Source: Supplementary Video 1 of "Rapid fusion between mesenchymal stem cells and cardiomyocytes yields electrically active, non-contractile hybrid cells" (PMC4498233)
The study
The authors grow human bone marrow-derived mesenchymal stem cells (hMSCs) together with neonatal rat ventricular myocytes (NRVMs) in a dish, and study how the two cell types interact directly and what properties the hMSCs have in co-culture.

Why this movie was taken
It is part of the first look at calcium handling in the hMSCs. The hMSCs were transduced with a lentivirus encoding the calcium sensor gCaMP3 (green, brighter when intracellular calcium rises) and plated on top of an NRVM monolayer. The NRVMs are not described as carrying a label in this experiment, so the green cells are hMSCs or cells that contain the hMSC-derived sensor. Live-cell imaging, apparently after about one day of co-culture; no drug is mentioned. Single green fluorescence panel. No clock is printed and the frame interval is not stated. The white scale bar has no printed length (100 µm in the related figure; not confirmed for the movie).

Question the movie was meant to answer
How does the gCaMP3 signal in individual hMSCs behave over time in co-culture with NRVMs, and does it differ between cells?

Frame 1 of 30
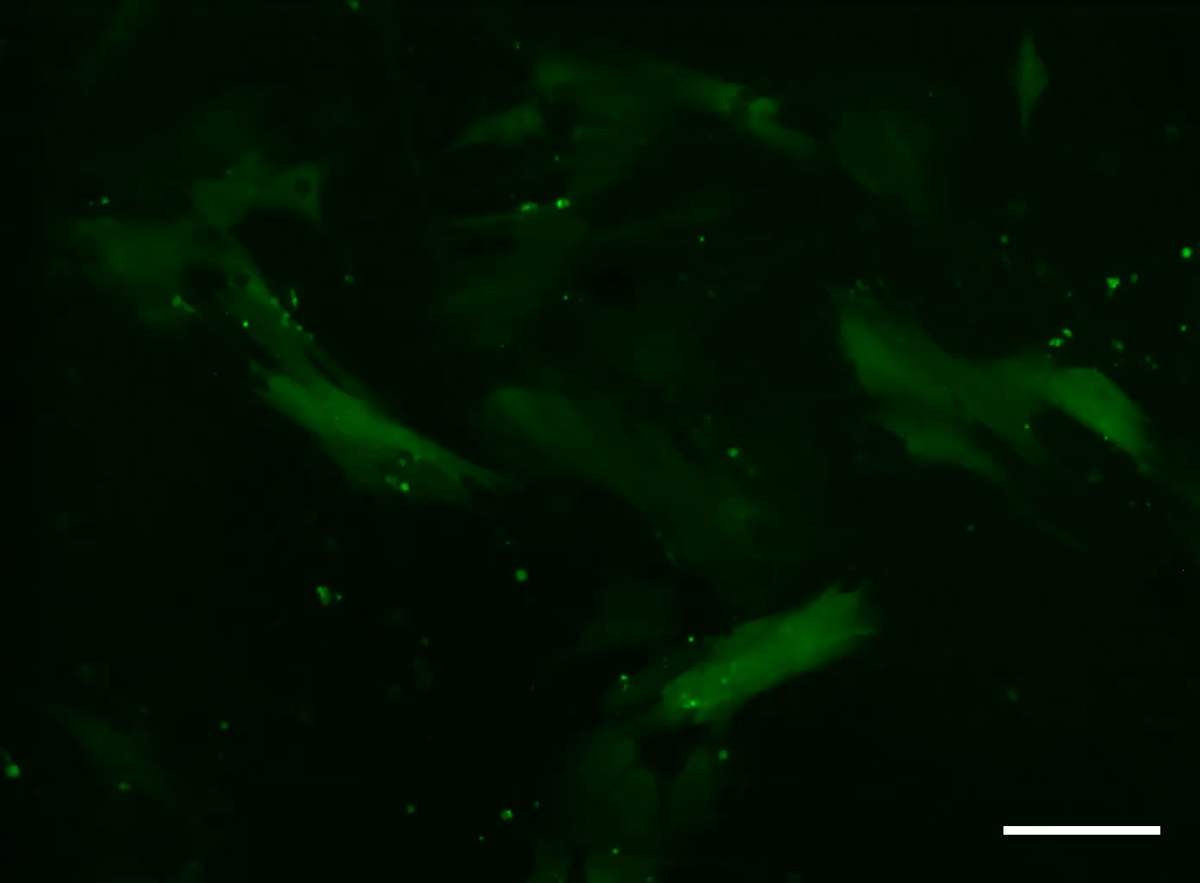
Human mesenchymal stem cells carrying gCaMP3 lie on a sheet of neonatal rat ventricular myocytes, which should fill the dark areas between them but give no signal of their own. gCaMP3 brightens when calcium binds its calmodulin domain, so a cell's brightness reflects both its free calcium and how much sensor it expresses. In other work, the two cell types handle calcium differently. Myocytes produce fast, rhythmic transients as L-type channel entry triggers ryanodine-receptor release, and SERCA and sodium-calcium exchange then clear it. MSCs typically show slow, irregular oscillations from IP3-receptor release and store refilling. The movie asks which pattern each sensor-bearing cell follows next to beating myocytes, where gap junctions, paracrine signals, mechanical pull or cell fusion could all influence it.

In this frame most cells are dim, consistent with low resting calcium. The spread, spindle-shaped and polygonal cells fit adherent stromal cells, though some broad, blunt-ended ones could be sensor-containing cells of another kind; shape alone cannot decide. A few elongated cells are moderately brighter than their neighbours, either from higher calcium or simply more sensor, which a single frame cannot separate. The small bright specks are probably debris or sensor aggregated in vesicles, rather than calcium release sites.

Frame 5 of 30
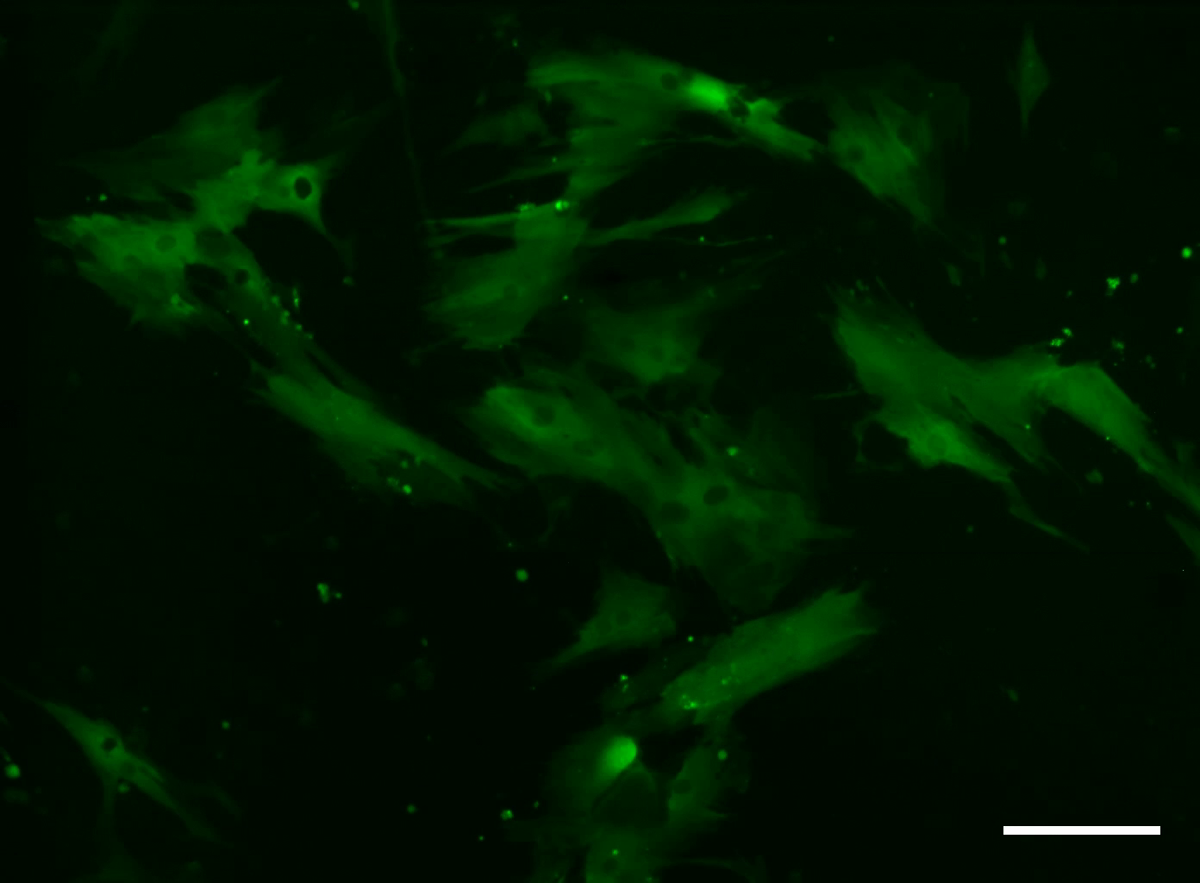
Many of the sensor-bearing cells raise cytosolic calcium almost together, and the sheet beneath them twitches in the same frame. gCaMP3 stays near baseline, rises faintly one frame before the current one, then jumps in separate groups and in an isolated spindle-shaped cell. The cluster of large cells joins more modestly than the small cell beside it. The steepest rise, about sixfold, fills the rounded end of a cell below one bright elongated cell, and a patch in the fan-shaped group rises about fourfold. The two bright elongated cells and a small diamond-shaped cell barely change, so their earlier brightness probably reflects more sensor or sustained calcium.

The specks keep their brightness, which argues against an illumination change, but some jump by roughly 1–3 µm if the bar is 100 µm, even where no sensor-bearing cell lies nearby. Contraction of the unlabelled myocytes is the likeliest cause, which makes their excitation the probable shared trigger. Responding cells could be coupled to it by gap junctions, or be myocytes that gained sensor by fusion or transfer. Pull alone is a weaker explanation, because one elongated cell is displaced without a calcium rise. Independent MSC oscillations would not be expected to align so well, but one rise cannot establish rhythm.

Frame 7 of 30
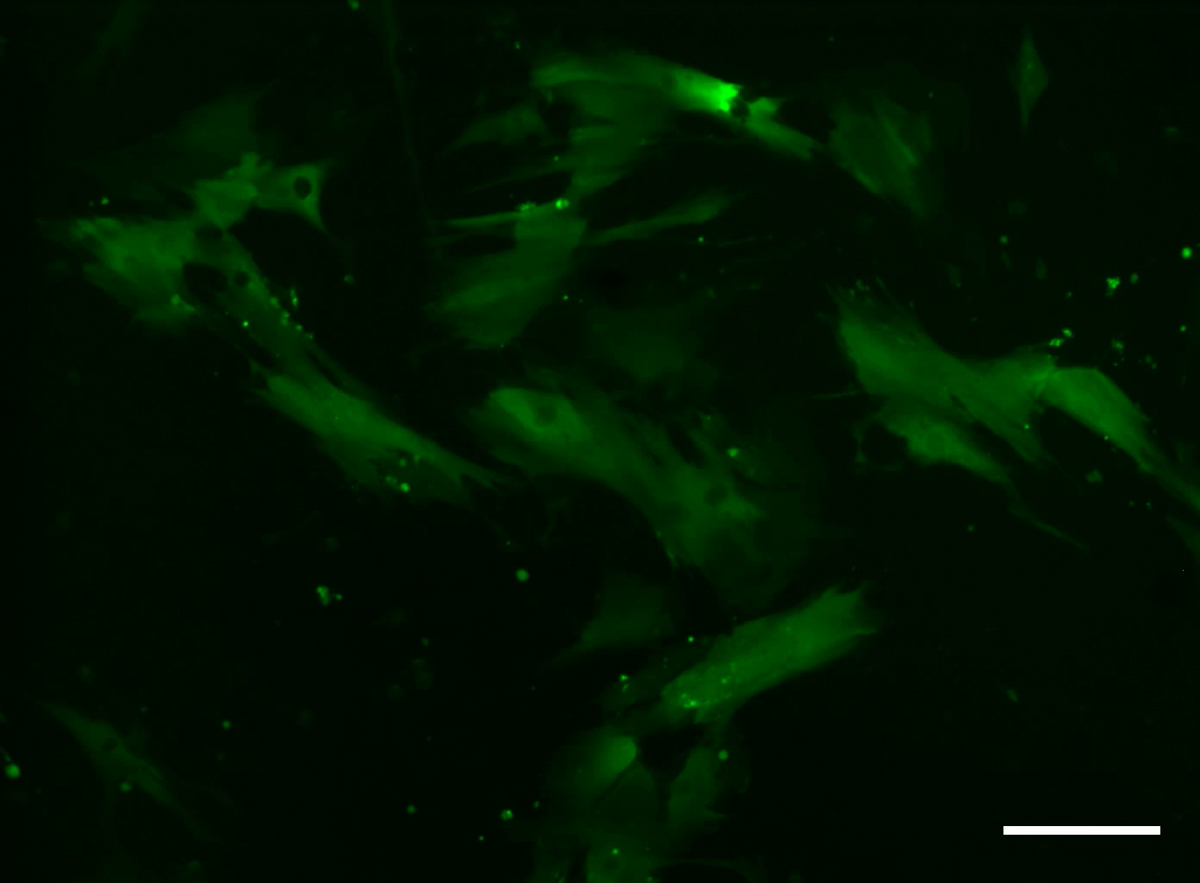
The responding cells turn to clearing calcium, so the shared rise was a transient rather than a sustained increase. The isolated spindle-shaped cell and the faint cell above the broad central one dim over both intervals, while the body of the central cell peaks one frame later and only then dims. Nuclei lose contrast as the cytoplasm fades. In myocytes SERCA and sodium-calcium exchange drive such a decline; MSCs also use plasma-membrane calcium pumps. Sensor unbinding also shapes the decay, so its speed alone cannot identify the cell type.

The large clustered cells rose with the others but barely dim yet, while the small cell beside them fades, so touching cells clear calcium at different rates. The bright elongated cells stay steady. Displaced specks are nearly back in place, as expected when the sheet relaxes.

The bright patch in the fan-shaped group instead climbs to about five times its starting level and its peak moves toward a dark gap beside it as the rest fades. A local calcium release spreading through that cell fits best; cytoplasm bunched by contraction would not easily give so large a change.

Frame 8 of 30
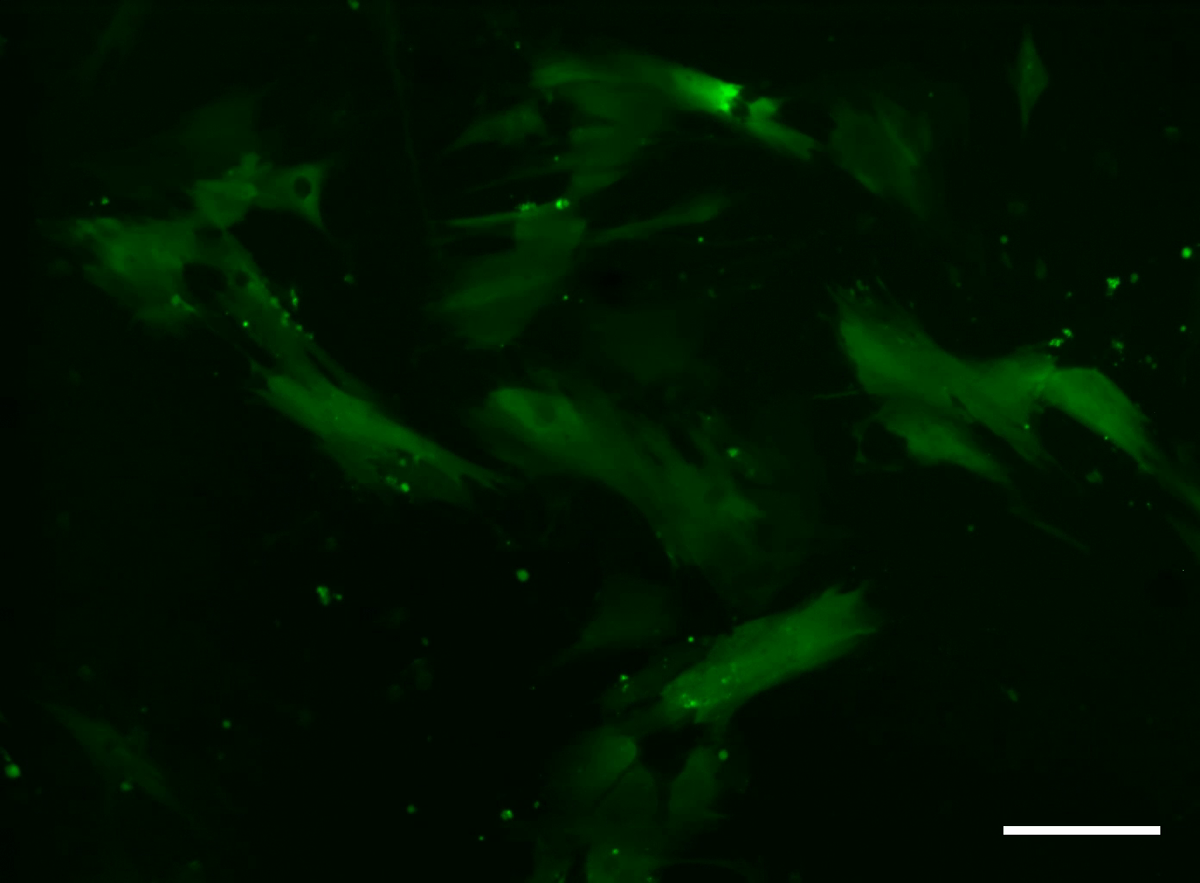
Most responding cells keep clearing calcium, but they approach rest at different speeds. gCaMP3 falls further in the broad central cell, and the isolated spindle-shaped cell and the faint cell above the central one are already close to baseline, so even a cell with little sensor signal took part in the transient. The large clustered cells have lost only a small part of their rise. The bright elongated cells hold steady, which argues against bleaching or a lamp change.

The rise took one or two frames and the decline has outlasted it. That fits a brief release followed by pumping into stores or out of the cell, with sensor unbinding adding some tail. Unbinding cannot explain the slow large cells by itself, since the same sensor dims quickly elsewhere; slower pumping, a larger release or sensor saturation is more likely.

The bright patch in the fan-shaped group now dims for the first time but is still about four times its starting level. Its late peak and later fall support a local calcium rise rather than a fixed spot of thick or sensor-rich cytoplasm.

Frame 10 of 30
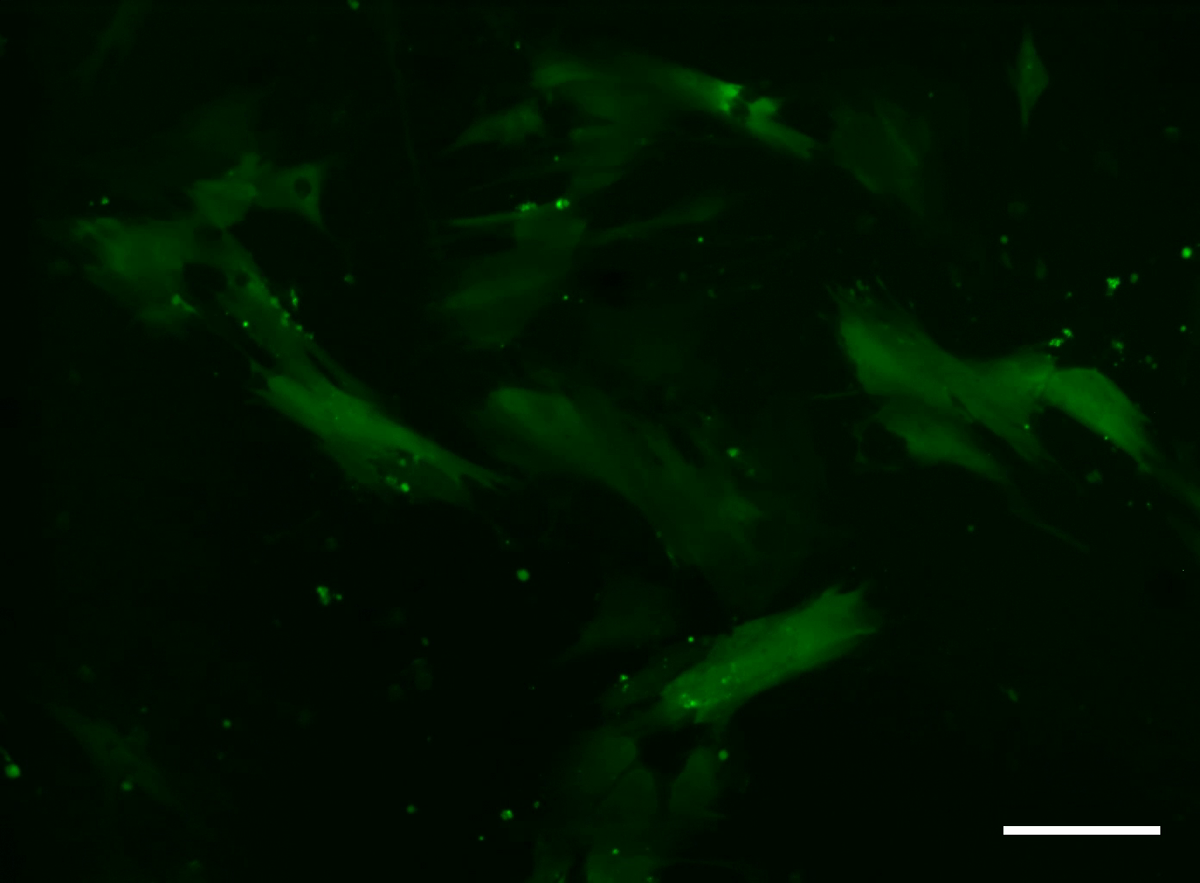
The fast responders have finished clearing the shared transient, while the slow ones are still at work. gCaMP3 is back at its starting level in the faint cell above the central one and close to it in the isolated spindle-shaped cell. The broad central cell remains about 40% above rest and the large clustered cells about 30–60% above, fading only slightly over these two intervals. The bright elongated cells remain steady. The same sensor thus reports full recovery in some cells and lingering calcium in others, so clearance capacity, or the size of the release, probably differs between them. No second rise has begun, so rhythm is still untested.

The bright patch in the fan-shaped group fades steeply over both intervals, to about twice its starting level, several frames behind the cytoplasm around it. Nearby specks hold steady. A local calcium rise, perhaps from the cell's own stores and slower to clear, fits this course, although local sensor saturation could also have delayed the visible fall. Regions of this group therefore do not all follow the shared transient in the same way.

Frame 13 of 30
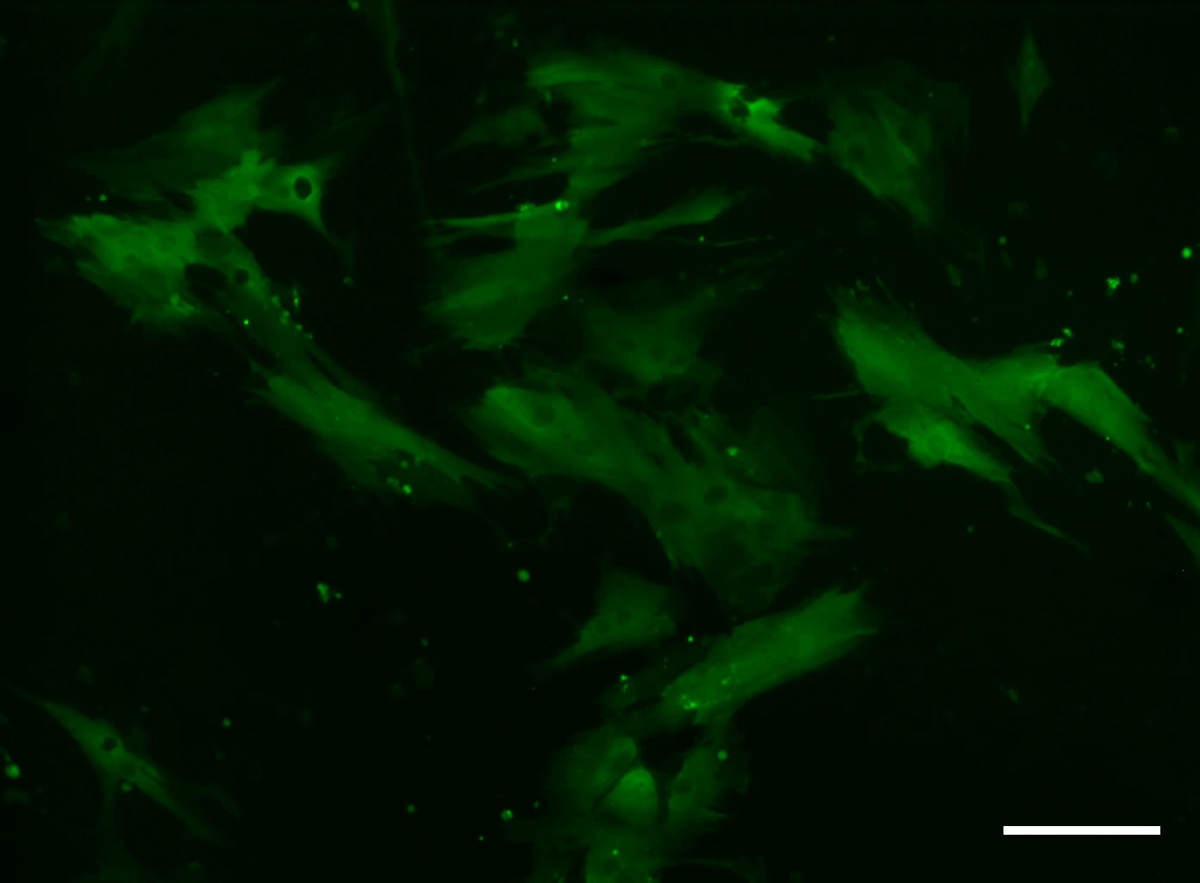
The same responding cells raise calcium a second time, so the shared transient recurs. gCaMP3 stays low, rises at most faintly, then jumps within one interval in the broad central cell, the faint cell above it, the separate groups and the isolated spindle-shaped cell. Specks jump as they did at the first rise, so the sheet twitches again in the same frame. The two rises are eight frames apart, which fits a paced rhythm, though one interval cannot show regularity.

The large clustered cells start this rise before clearing the last one and reach a higher level than at the first peak. The bright elongated and diamond-shaped cells again stay nearly steady.

Two places change behaviour. Below the elongated cell, a small rounded cell that ignored the first event now begins to fire from its tip, while the rounded end touching it rises far less than before. In the fan-shaped group, the patch that flared barely exceeds its surroundings; cytoplasm across the dark gap is now the brightest part. The flare was therefore not a fixed feature of every beat. Recurring myocyte excitation probably drives the responders, by coupling or because some are myocytes carrying sensor.

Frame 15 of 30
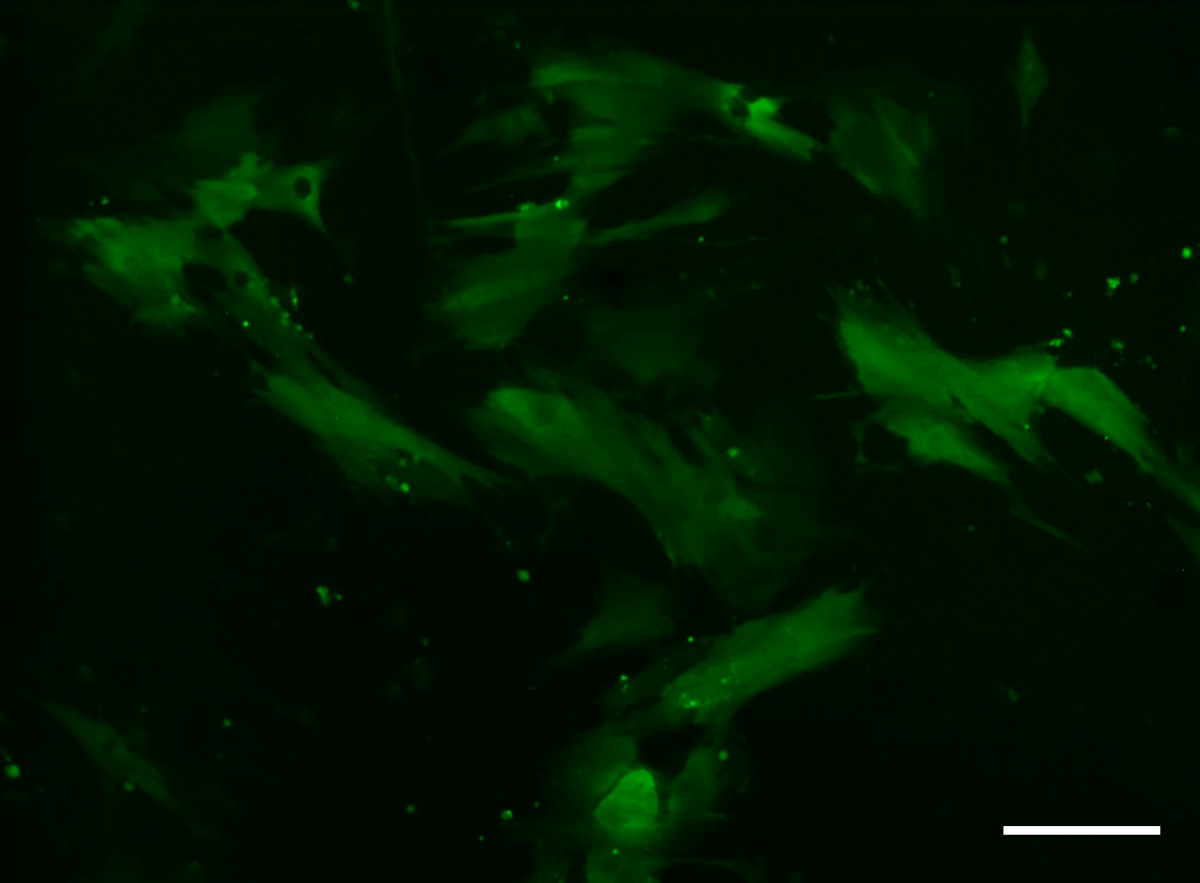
The small rounded cell that began firing with the second shared rise carries its calcium increase from the tip through the whole cell. gCaMP3 peaks at about seven times its starting level one frame after the fastest responders and is still near that peak in the next frame. It started with the shared event, so delivery from the beating sheet is plausible, but its silence at the first one suggests a high threshold or intermittent coupling. A release from its own stores that happened to coincide is also possible.

The other responders replay their earlier course. The isolated spindle-shaped cell and the faint cell above the central one fall first, and the spindle cell's nucleus nearly disappears into the dim cytoplasm. The central cell's body peaks one frame later, then dims, as does the small cell in the cluster. Calcium handling is therefore reproducible within each cell.

The large clustered cells and the cytoplasm beside the dark gap of the fan-shaped group also peak late and lose little, so they belong to the slow-clearing type. The bright elongated cells stay steady.

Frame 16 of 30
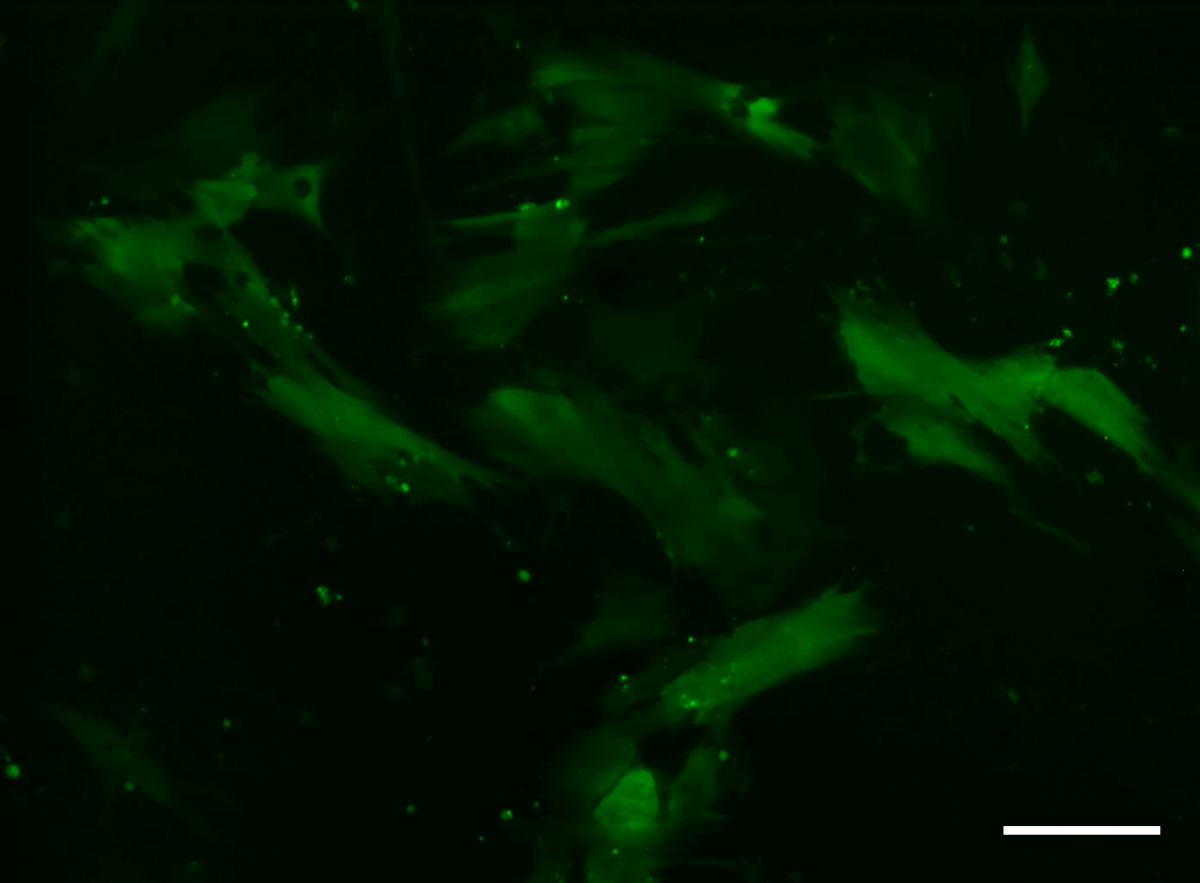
The responding cells keep clearing calcium after the second transient, each on its own schedule. Three frames after the fast peak, the isolated spindle-shaped cell and the faint cell above the central one are back to nearly the level they had at this stage of the first cycle. In them, each release seems to be met by the same removal capacity.

The large clustered cells differ. They dim only slowly and stand at more than twice their starting signal, well above the same stage of the first cycle. Calcium, or calcium-bound sensor, is therefore carrying over from one event to the next, as expected when beats arrive faster than a cell can clear. The cytoplasm beside the dark gap of the fan-shaped group behaves in the same way.

The small rounded cell stays bright and dims only slightly, so its calcium also outlasts that of most responders. A larger release, weaker clearance or saturation of its sensor could each produce this plateau. The bright elongated cells remain steady, so the build-up elsewhere is not a lamp drift.

